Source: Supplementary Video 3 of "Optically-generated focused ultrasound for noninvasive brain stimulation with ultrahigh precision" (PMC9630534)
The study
The authors build a curved soft pad of candle soot in PDMS that turns a nanosecond laser pulse into a focused ultrasound pulse (about 15 MHz), and test what this ultrasound does to cultured neurons and to mouse brain.

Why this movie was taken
It belongs to the culture tests without skull in the path ("direct"). Primary cortical neurons from embryonic day 18 rats, 10 to 13 days in culture, express the calcium sensor GCaMP6f (brighter green when calcium rises; dark background shown blue). The pad sits about 2 mm above the cells, with its focus aligned beforehand to the centre of the field. One laser pulse (3.5 mJ/cm2) gives a single ultrasound cycle at 29.8 MPa; its time is not stated. Single panel, wide-field fluorescence, 10x objective. Playback is 5 times faster than real time. Clock in seconds at top right; the first frame reads 13.95 s and the last 13.85 s, so the first may be a stray cover frame. Scale bar 50 µm.

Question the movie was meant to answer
Does neuronal calcium fluorescence change around a single ultrasound cycle, and if so, when and where?

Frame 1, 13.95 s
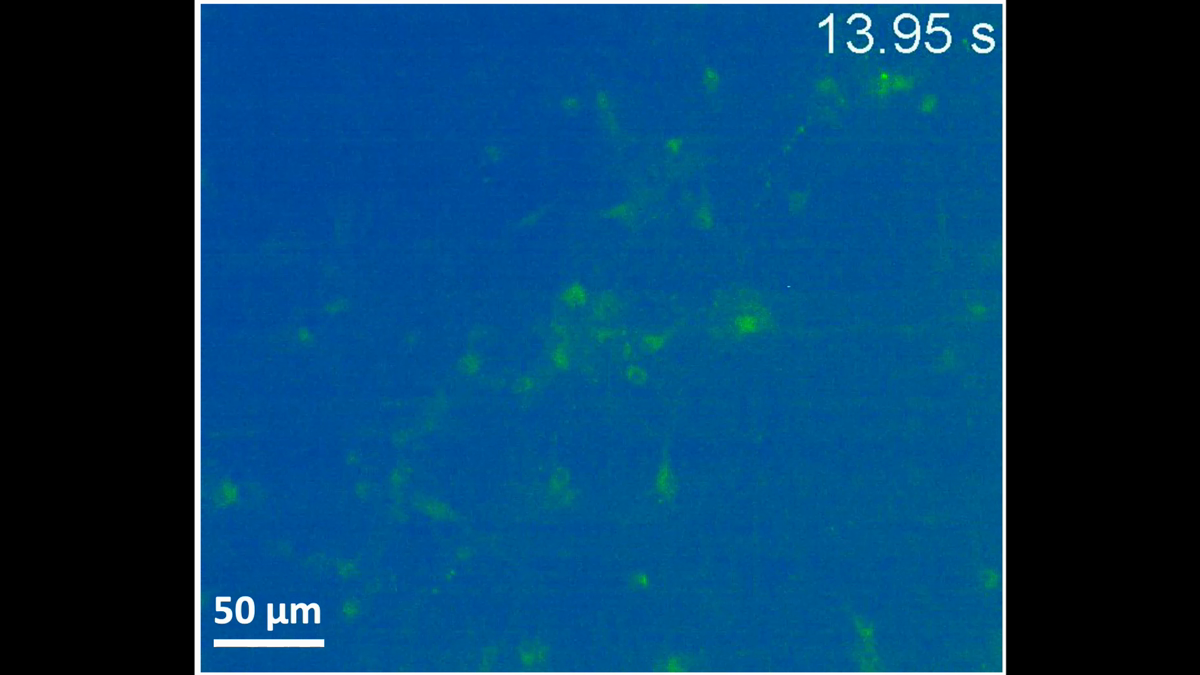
Rat cortical neurons, about two weeks into building a network in culture, carry GCaMP6f, which brightens when calcium binds its calmodulin domain. At rest, pumps and exchangers hold cytosolic calcium near 100 nM. Spikes open voltage-gated channels and synaptic input opens NMDA receptors, so calcium rises within tens of milliseconds and clears over a second or so. The experiment asks whether one ultrasound cycle, lasting well under a microsecond, can start such a rise. In other work, ultrasound has been proposed to act through mechanosensitive channels, membrane deformation or brief pore formation; calcium imaging alone would not separate these.

Here most labelled neurons look close to rest: scattered somata glow only faintly above background, and few neurites show. One soma near the centre is a ring with a dark middle, as expected when the sensor stays out of the nucleus, a sign of a healthy cell. Below it, a tapered soma extends a single process, probably a dendrite. The few brighter somata could have more calcium or simply more sensor; one frame cannot tell. A beaded string in the upper part may be a varicose axon or a degenerating neurite. Because the clock reads 13.95 s, this may be a late state, so I would not treat it as the pre-pulse baseline.

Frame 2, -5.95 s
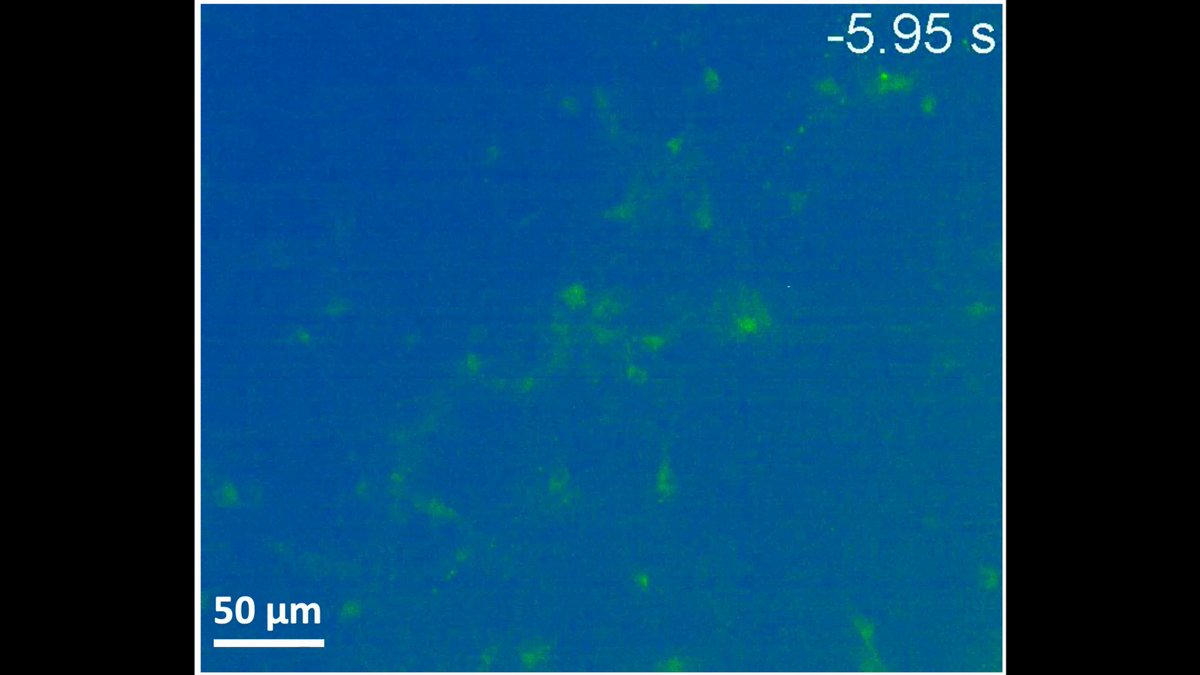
The network is in its resting state, and this is the better baseline. The negative clock suggests that zero marks the laser pulse, though that is my inference, so these neurons have probably not yet met the ultrasound. Calcium extrusion is keeping pace with leak and any sparse spiking, and no soma stands out as firing strongly.

The brightest somata are the same ones seen in the 13.95 s frame, at similar brightness. GCaMP6f signals from brief spiking fade within about a second, so this steadiness favours high sensor content or chronically raised calcium over a chance transient.

Three somata are clearly dimmer here than at 13.95 s: one at the left of the central cluster, one at the far left edge and one toward the lower left. The ring-shaped soma and the beaded string do not differ. If 13.95 s is a late frame, those three cells held extra calcium by then, as a few independently active neurons would; the two frames alone cannot link that to the pulse. Cells and neurites sit in exactly the same places in both frames, which argues against gross detachment between the two times.

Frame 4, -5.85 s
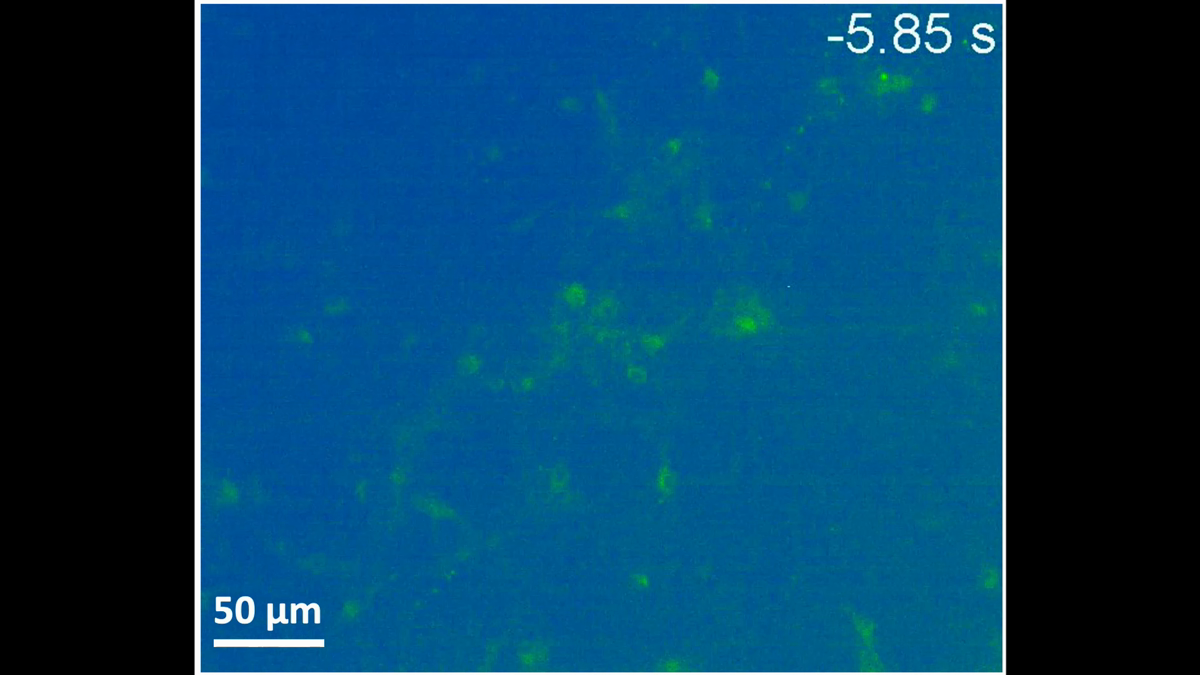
The network stays at rest: over this tenth of a second no soma shows a clear calcium rise, and no group of cells brightens together. GCaMP6f reaches most of its peak within about 0.1 s of a spike burst, so a strong network burst starting here should already show. Cortical cultures often fire spontaneous synchronized bursts in other work, alternating with quiet periods (PMC5567348), so quiet stretches like this matter for judging any later response. Single spikes could still go unseen at this magnification and noise level.

The brightest soma, right of the central cluster, keeps its glow, as do the smaller somata around it. The tapered soma below looks slightly more hollow, and faint neurites and beads vary in clarity, but these changes are within the noise.

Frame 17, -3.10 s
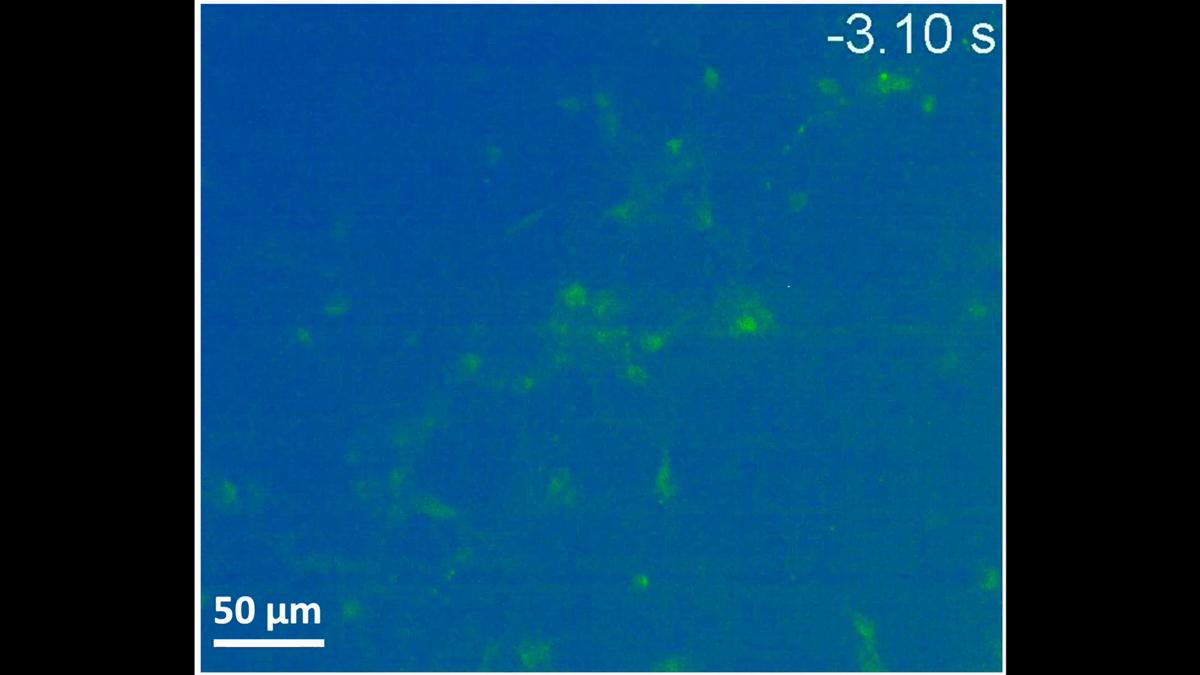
The neurons stay at rest for nearly three more seconds: no soma brightens and then decays, and no group of cells rises together. GCaMP6f signals from a strong network burst usually take about a second to fade, so a large synchronized burst would probably have been caught here. The culture is therefore quiet but not proven silent, because single spikes could fall below the noise or between the moments seen.

The brightest soma, right of the central cluster, holds its glow throughout, well beyond the decay of one brief transient. This strengthens the case for abundant sensor or steadily raised calcium, though neither can be singled out. The tapered soma and its process waver slightly without a trend, and its hollow look does not persist, so I still read that as noise. There is also no progressive dimming that would suggest strong bleaching, which leaves a stable baseline for judging a later calcium rise.

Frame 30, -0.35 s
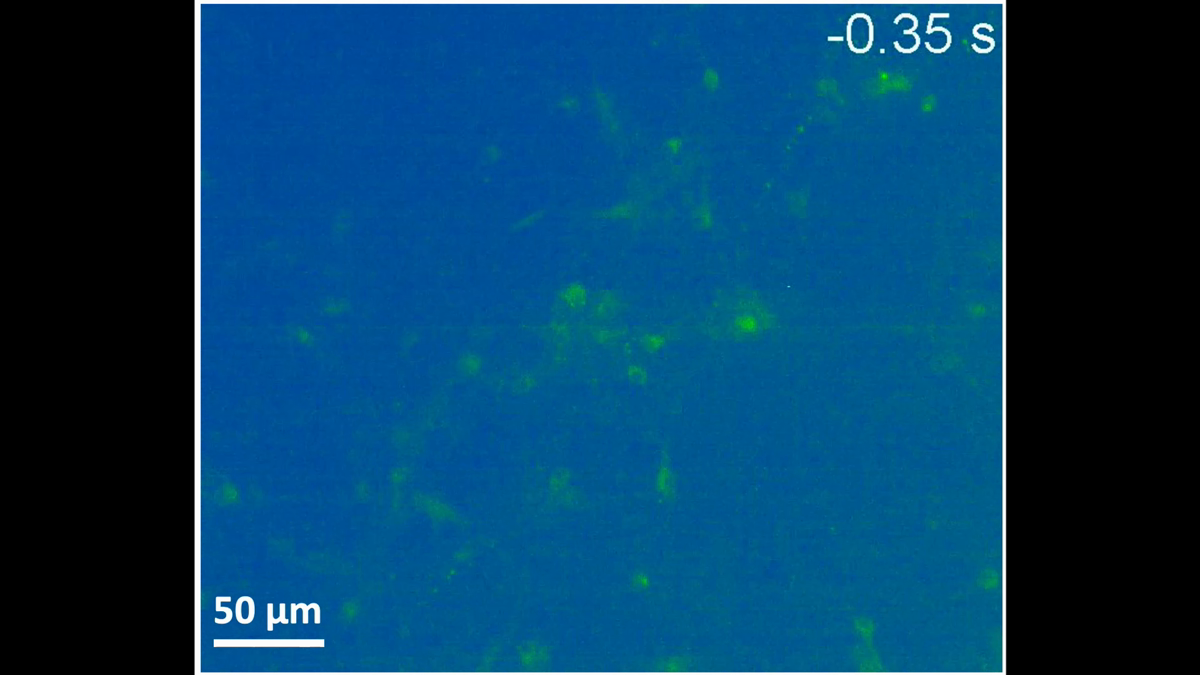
The network stays at rest up to about a third of a second before clock zero, the likely moment of the pulse. No soma shows a calcium rise and decay, and no group of cells brightens together. With nearly six seconds of baseline sampled, the neurons appear to be holding calcium steady. A strong burst just before zero would probably still be fading now, so a clear rise soon after zero would be hard to explain as leftover spontaneous activity. A chance burst at that moment would remain possible.

The ring-shaped soma, with its dark nucleus, and the beaded string look the same as at the start. The beads, including a second row at lower left, are thus a pre-existing feature, so their presence later should not be read as ultrasound damage.

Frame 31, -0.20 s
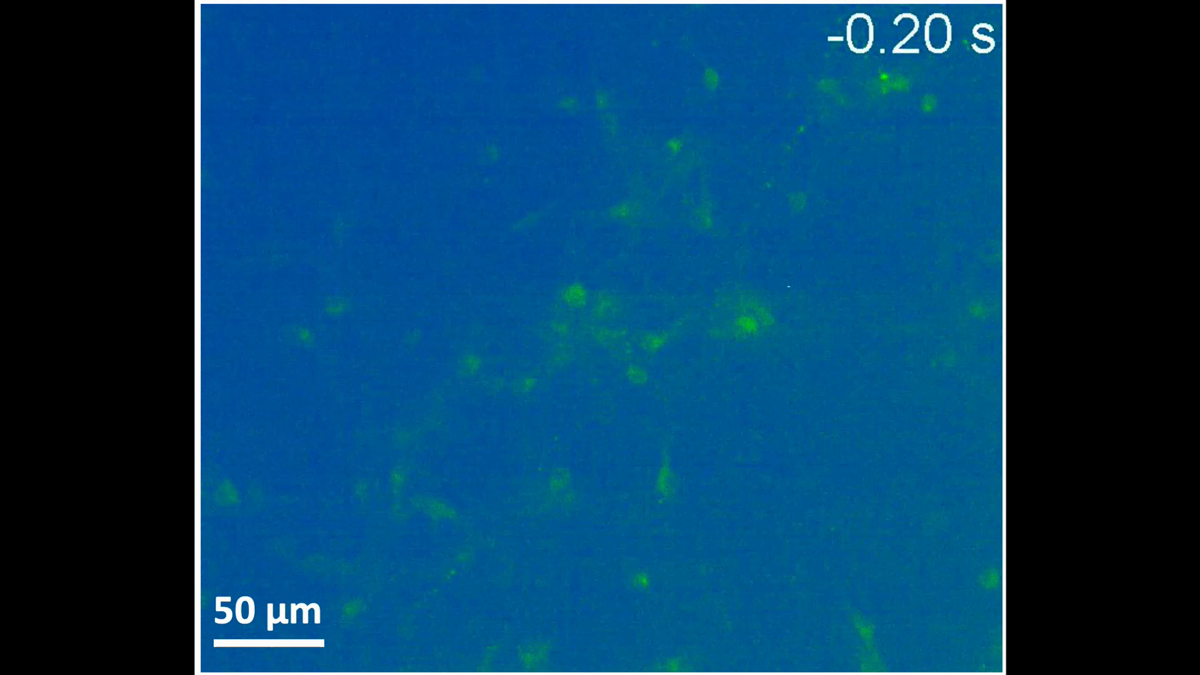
The network is still at rest a fifth of a second before clock zero. No soma shows a clear calcium rise, and no group of cells brightens together. In GCaMP6f-expressing neurons, 0.15 s is enough for a strong burst to bring the sensor near its peak, so a large synchronized discharge probably did not begin in this interval. Sparse single spikes could still be missed.

The brightest soma holds its glow, and small changes in the haze around it do not exceed the earlier flicker. The ring-shaped soma looks a little more filled in, also within noise; its dark centre has recurred throughout the baseline, so the sensor does appear to stay out of its nucleus, as expected for an intact cell. Nearly six seconds without a detectable event now stand behind whatever happens next.

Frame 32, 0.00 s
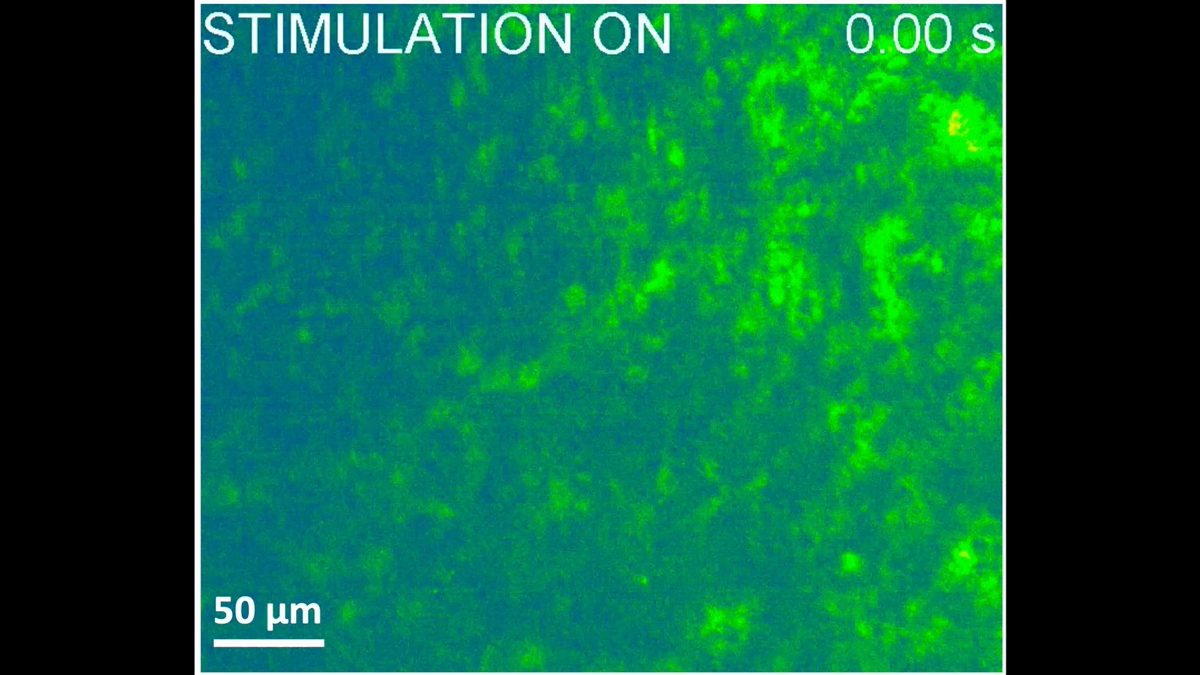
The neurons now receive their single ultrasound cycle: the "STIMULATION ON" label confirms that clock zero marks the pulse. Light jumps across the field, most strongly on the right, but this is not a calcium response. GCaMP6f should brighten the mapped somata and neurites, whereas the strongest patches are irregular and lie largely where the baseline showed no labelled cells.

The resting somata are still in place beneath the flash. The brightest one right of the cluster, the soma at the cluster's top and the tapered soma each stand above their surroundings by about as much as before. The extra light is therefore added on top of the cells' own signal and does not come from the sensor, and no gross displacement or loss of focus is seen. Laser light leaking through the soot pad, or light emitted by the pad, is the likelier source. A similar patchy flash appears with the pulse in the study's transcranial movie of a different culture.

Real calcium entry, through mechanosensitive channels or transient membrane pores, may be starting underneath, though no large rise can be made out against the uneven light. If it has begun, it should outlast the flash and follow cell outlines.

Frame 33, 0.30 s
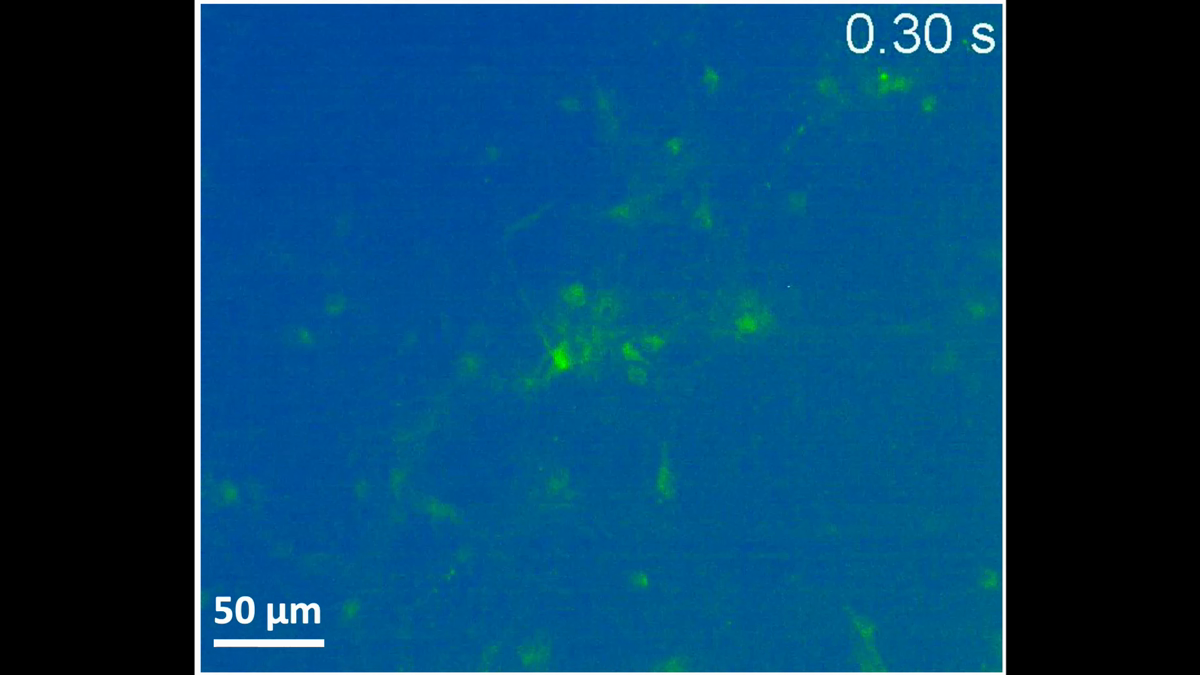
Several neurons of the central cluster are now taking up calcium together. A soma at the left of the cluster has become the brightest cell in the field, and a second at its right edge, directly above the ring-shaped soma, has brightened with a short process. Both were barely visible at rest, so low resting calcium or low sensor brightness has given way to a large rise. The haze between them, probably dendrites or an out-of-focus cell, brightens too. The left neuron's thin process is already visible for about 60 µm. The flash has vanished and the mapped cells are exactly where they were, which supports reading it as light from the pulse and argues against gross detachment.

The rise outlasts the flash and follows cell outlines, as GCaMP6f should. The somata lie in a patch roughly 60 µm wide, while the ring-shaped soma, the tapered soma below and scattered outer cells stay near baseline, so this is not a field-wide network burst. Buffered calcium diffuses only a few micrometres in 0.3 s, so calcium probably entered along the thin process itself, perhaps as spikes opened voltage-gated channels. Mechanosensitive channels or transient pores may have started it; a chance local discharge remains possible.

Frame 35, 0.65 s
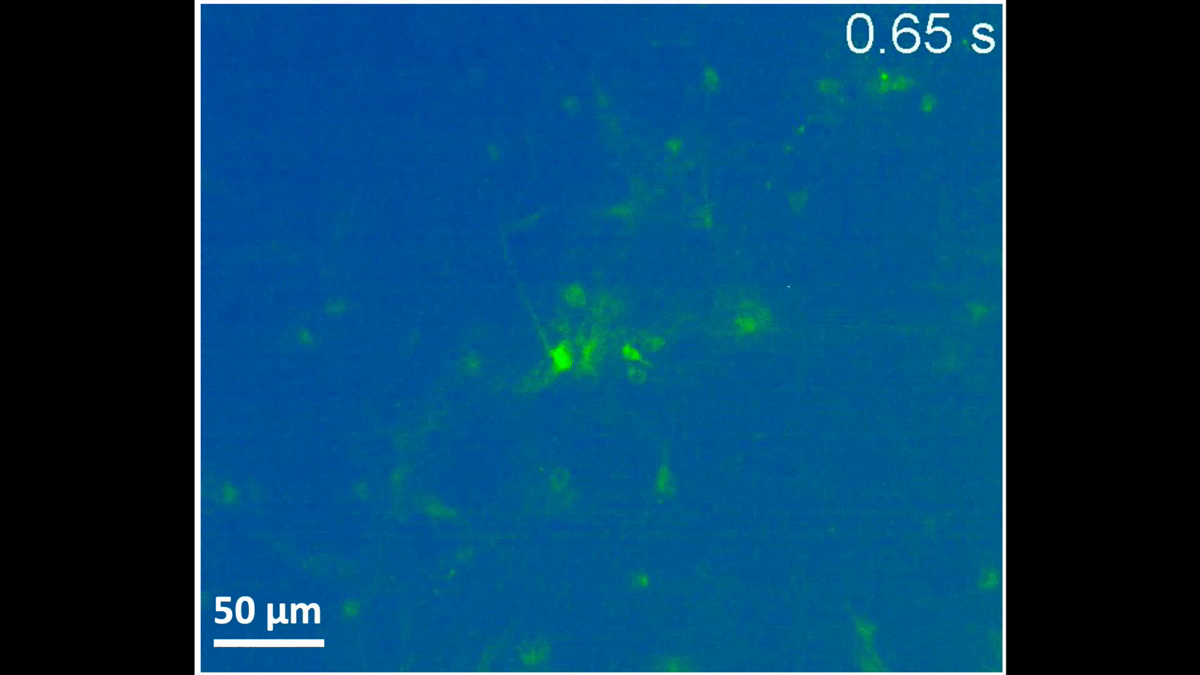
Calcium is still climbing in the central neurons two-thirds of a second after the single ultrasound cycle. The left and right somata rise side by side, each gaining more than half again over its level at 0.30 s, and the haze between them nearly doubles. In other neurons GCaMP6f keeps rising for only about 75 ms after a brief five-spike burst, then decays over some 0.4 s (PMC5138832). One brief burst at time zero should therefore be fading, so this favours continued entry, repeated firing or release from internal stores. Cultured cortical neurons given a much longer, 0.5 s ultrasound pulse also responded slowly, with a delay of about 0.2 s and a maximum near 1.7 s (PMC8789820).

The left neuron's thin process strengthens and a faint continuation appears for roughly another 50 µm. It is an existing neurite gaining signal, not growth.

The tapered soma and outer cells show no matching rise, so the response remains local. The parallel rise of the two somata fits either shared exposure or a shared synaptic drive; relay between them would take milliseconds, far below the frame interval.

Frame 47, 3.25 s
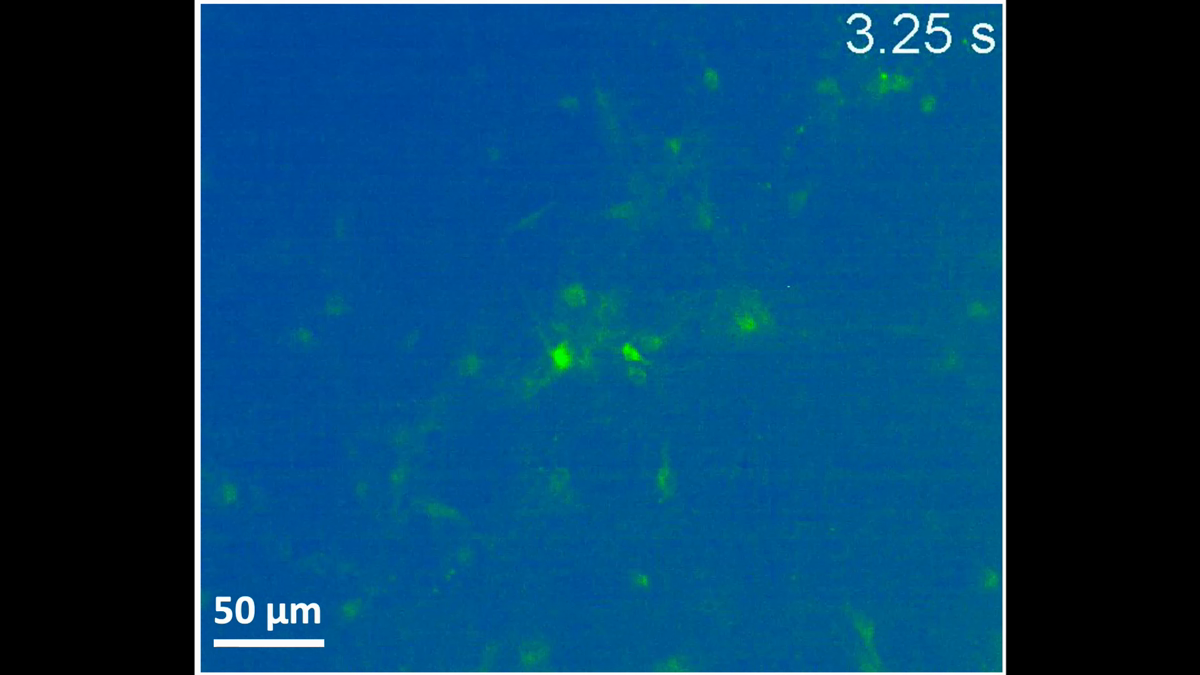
The central neurons have passed their calcium peak, but their parts recover at different speeds. The haze between the somata peaks first, near 0.65 to 0.8 s, and is down to about a third of its peak by 3.25 s; the left cell's long thin process fades from about 2.3 s to a similar fraction. The left soma peaks at about 1.3 to 1.75 s and still keeps roughly four-fifths of its rise, while the right soma has hardly declined. A thicker process from the left soma toward the lower left, and the right soma's short process, also keep most of their signal. Thin neurites have more membrane per volume, so pumps and exchangers should empty them faster than somata and stout processes, although weak signals also reach the noise sooner.

GCaMP6f unbinds calcium too fast to explain the bright somata after one brief burst, so calcium itself probably stays high through continued entry, repeated firing, store release or slow extrusion. Lasting membrane leak is possible, but the left cell's partial recovery argues against unchecked entry there. The tapered soma and outer cells still do not join in.

